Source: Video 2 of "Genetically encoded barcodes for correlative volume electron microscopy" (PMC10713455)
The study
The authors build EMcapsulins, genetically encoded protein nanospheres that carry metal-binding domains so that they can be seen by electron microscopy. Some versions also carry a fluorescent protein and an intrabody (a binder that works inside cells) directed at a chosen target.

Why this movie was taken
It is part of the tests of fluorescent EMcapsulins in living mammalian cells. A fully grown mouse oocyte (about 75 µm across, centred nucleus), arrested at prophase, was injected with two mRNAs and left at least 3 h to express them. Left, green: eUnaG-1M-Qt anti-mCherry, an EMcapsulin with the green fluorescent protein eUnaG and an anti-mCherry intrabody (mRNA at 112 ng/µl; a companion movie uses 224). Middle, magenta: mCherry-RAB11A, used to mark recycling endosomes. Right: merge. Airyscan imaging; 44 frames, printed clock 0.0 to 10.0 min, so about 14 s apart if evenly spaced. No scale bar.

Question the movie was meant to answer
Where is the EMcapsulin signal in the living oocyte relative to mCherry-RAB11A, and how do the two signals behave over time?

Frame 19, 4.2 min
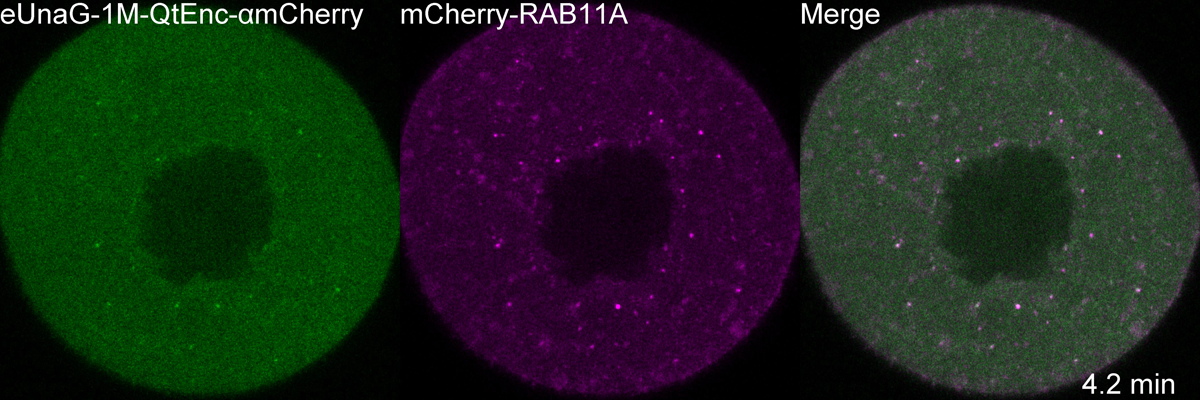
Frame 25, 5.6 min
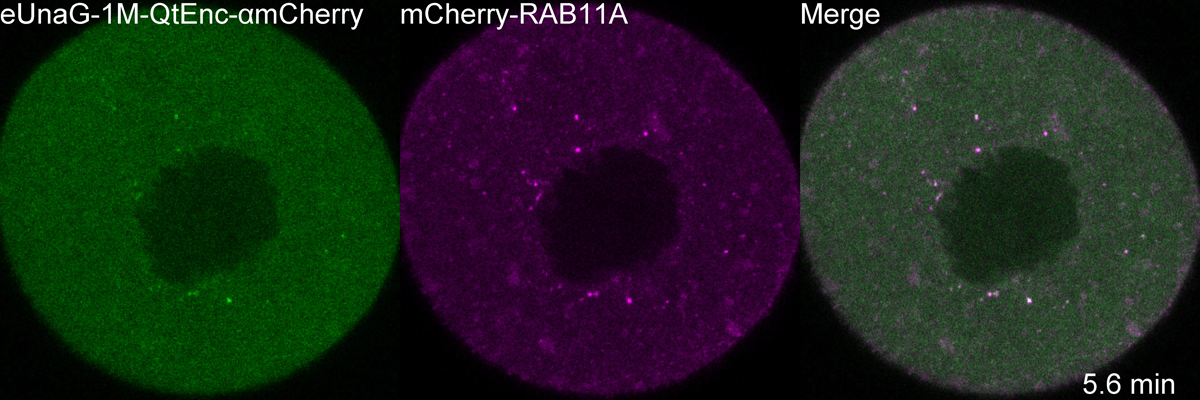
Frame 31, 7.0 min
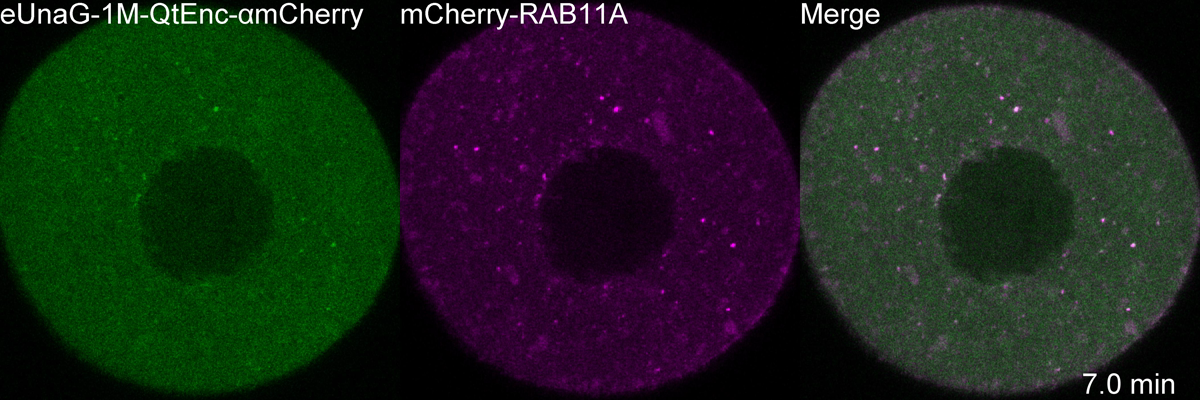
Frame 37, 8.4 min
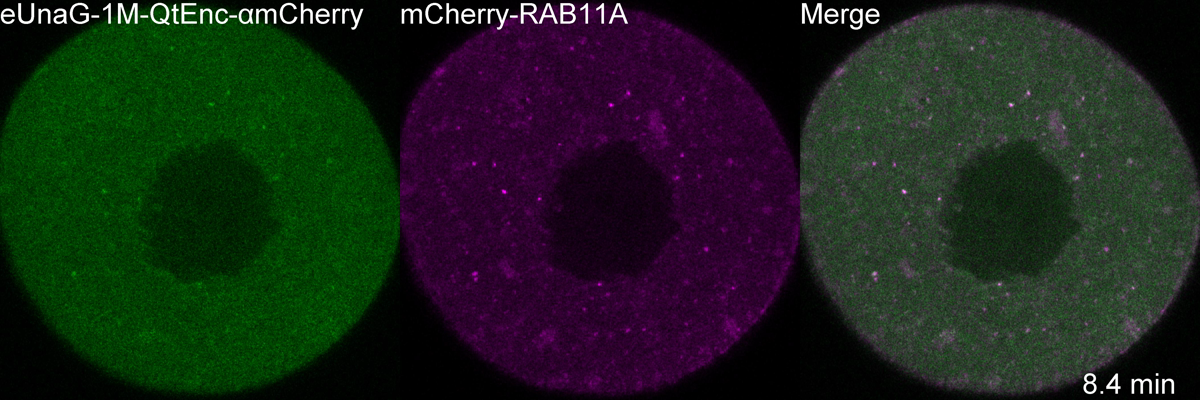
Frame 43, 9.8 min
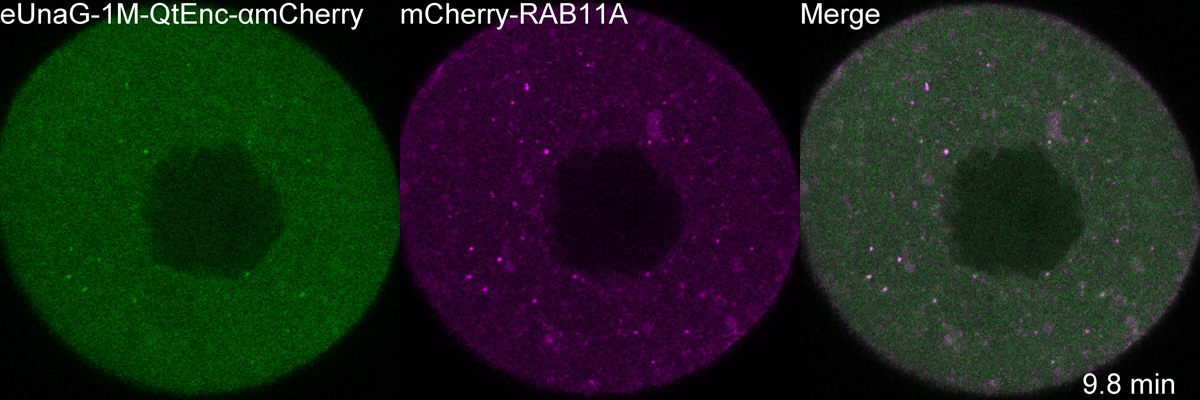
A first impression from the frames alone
Bright RAB11A vesicles repeatedly stop at the margin of the stationary RAB11A patch, as if it were a docking or sorting station. Seen: the patch stays in place while nearby vesicles turn over. Bright vesicles recur at its edge: at its outer side at 4.7 and 5.4-5.6 min, as a closely stacked doublet at 6.3 min, as one larger spot at 6.5 min, and at its nuclear end in several frames from 8.9 to 10.0 min. Inference: the patch may be a long-lived recycling-endosome or Golgi-associated hub that receives or releases vesicles, or part of an endolysosomal assembly of the kind known in mouse oocytes. The doublet followed by a single spot could be tethering or fusion, but identity across 14 s is not proven. The notes record the vesicles but do not test whether visits exceed chance in the vesicle-rich perinuclear zone.

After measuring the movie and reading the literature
Vesicles beside a RAB11A patch: docking unproven
In one living mouse egg cell, bright RAB11A vesicles appear in three or four short episodes at the edge of a long-lived RAB11A patch near the nucleus, but none of the three similar inner bodies in two companion movies showed vesicles favouring the margin itself, so a docking station is not shown.

The tests that would show docking (fast volumes, a second marker, a perturbation) are not in these data. What follows concerns one patch in one mouse oocyte, seen in one plane every 14 s.

Near the one o'clock side of the nucleus sits an elongated, diffuse RAB11A patch. It is real: present from the first frame, brightening against its surroundings, turning slowly and hardly shifting. It lies about 4-6 um from the nucleus rather than on its rim (inferred scale).

Bright vesicles do appear at its edge at the frames named, in three or four episodes (frames 19-24, 27-31 and 38-44). To test chance, I moved the patch outline to other angles around the nucleus. In frames 14-44, 12 bright spots lay in or within 3 px of the patch, against 3.1 expected and at most 9. That supports a real local cluster, and linked visits there were longer than average (3.0 against 1.5 frames). But the window was chosen after looking. Counted as separate visits, the excess is within two standard deviations (7 against 5.4, or 6 against 2.8). Frames 1-13 show none, the whole-movie count within 9 px is ordinary (19 against 12.7, p 0.19), and persistence in a wider shell is normal (0.44 against 0.37).

The companion movies allow three more tests. Video 3 has two round RAB11A bodies about 8 um wide. Vesicles touch their rims, and body 1 has more margin visits than all rotated sites (17 against 7.9). Yet vesicles are 1.6 to 2.2 times as common in nearly every ring, and 4.5 times in body 1's outermost: a crowded region, not a special margin. The inner body in Video 1, which lacks capsulin, has no excess (8 against 15.0 +/- 7.1). So 0 of 3 bodies show a margin-limited excess. The Video 1 bodies also mean capsulin is not required to make such bodies.

The doublet at frame 28 is one barely resolved vertical bar. Red then falls, partly from clipping, while green is unchanged into frame 29. Fusion, compaction and scan distortion cannot be told apart. The late spot wanders up to 9 px from the edge.

The source paper reports colocalisation, volume and speed; its Supplementary Fig. 4a pictures the Video 3 bodies without comment. Large endosome-lysosome assemblies (ELYSAs, PMC11913445) are known at this stage, and the similar ELVAs are linked to RAB11A. The patch may be one, but no marker tests it.

Verdict: patch and vesicle episodes are seen; a docking or sorting station is not supported, though occasional tethering is not excluded.

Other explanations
1. True tethering or docking at the patch: about 15%. For: 12 against 3.1 core sightings in frames 14-44, longer linked visits. Against: 3-4 episodes only, window chosen after looking, visit number within 2 s.d., absent in frames 1-13, excess limited to the margin in 0 of 3 testable bodies elsewhere, ordinary persistence in the wider test.
2. The spots are denser pieces of the patch, or vesicles budding from it: about 10%. For: some lie on or inside the outline at frames 20-28. Against: similar spots occur all over the cell. Not separable in one slice.
3. Vesicles passing above or below the patch: cannot be excluded in one plane; included in the best explanation.
4. Capsulins with many anti-mCherry binders glue RAB11A membranes into the patch: about 5-10%. For: the source paper reports Cx43 clustering in the ER at full intrabody load, and the largest bodies are in the movie with most capsulin mRNA. Against: bodies also occur in Video 1 without capsulin, and green enrichment is only 1.07-1.16. Those in Video 1 are smaller, so an effect on size is untested.
5. Fusion of the frame 28 doublet: undecided, about 10%. For: green is unchanged from frame 28 to 29. Against: red falls (partly clipping) and the doublet is barely resolved. A single vesicle moving along the slow scan direction would also give a square-ended vertical bar, but this is inference: vertical stretching is not common among bright spots (8% vertical, 14% horizontal).

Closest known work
Nearest, PMC11913445 (opened): ELYSAs in mouse oocytes, spherical, ellipsoidal or concatenated assemblies of endosomes, lysosomes and tubules, present at the germinal vesicle stage (rarely over 5 um, more in the medial region), up to 7-8 um in mature eggs. Same: cell type, large assemblies, medial position at this stage. Differs: RAB5, RAB7, LAMP1 and LC3 in fixed cells; no RAB11A found in the passages read; the Video 3 bodies (about 8 um) are larger than usual for this stage.
PMC11338593 (opened): commentary on ELYSAs citing the independent ELVA paper (Zaffagnini 2024, Cell), which I did not read.
PMC13373198 (opened, passages): says the cortical relocation of ELVAs depends on the actin/RAB11A axis. Differs: no live RAB11A vesicle contacts in the passages read.
PMC12884753 (opened, passages): CCDC41 and Rab11a-vesicle fusion with the plasma membrane in oocytes; says ELVAs depend on Rab11a for cortical movement. Differs: no docking at a patch in the passages read.
Left as new: only a live view of RAB11A on such bodies in prophase oocytes, with identity unproven; vesicle docking is not established.

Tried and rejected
Half-max masks from 5-frame medians can bulge around a resident vesicle, so the main test was redone with leave-out masks. A first Video 3 test with added patch background gave a margin excess (14 against 5.7 and 12 against 3.7); with spike-free masks and wider rings the excess spread over all distances, so margin specificity was dropped. Detector check: 1027 of 1031 injected spots were recovered in and around a Video 3 body; this was not repeated on the smaller main patch. Other inner or cortical patches in the main movie show no clear excess: 5 against 6.2, 2 against 2.4, and 1 against 0.0 (sparse). Video 3 persistence was 3/16 against 0.11 and 1/9 against 0.09, too few to judge. The first visit analysis returned no output and was rerun as a check. My earlier rejection of fusion by summed signal was too strong: red is clipped in frame 29 and green is unchanged.

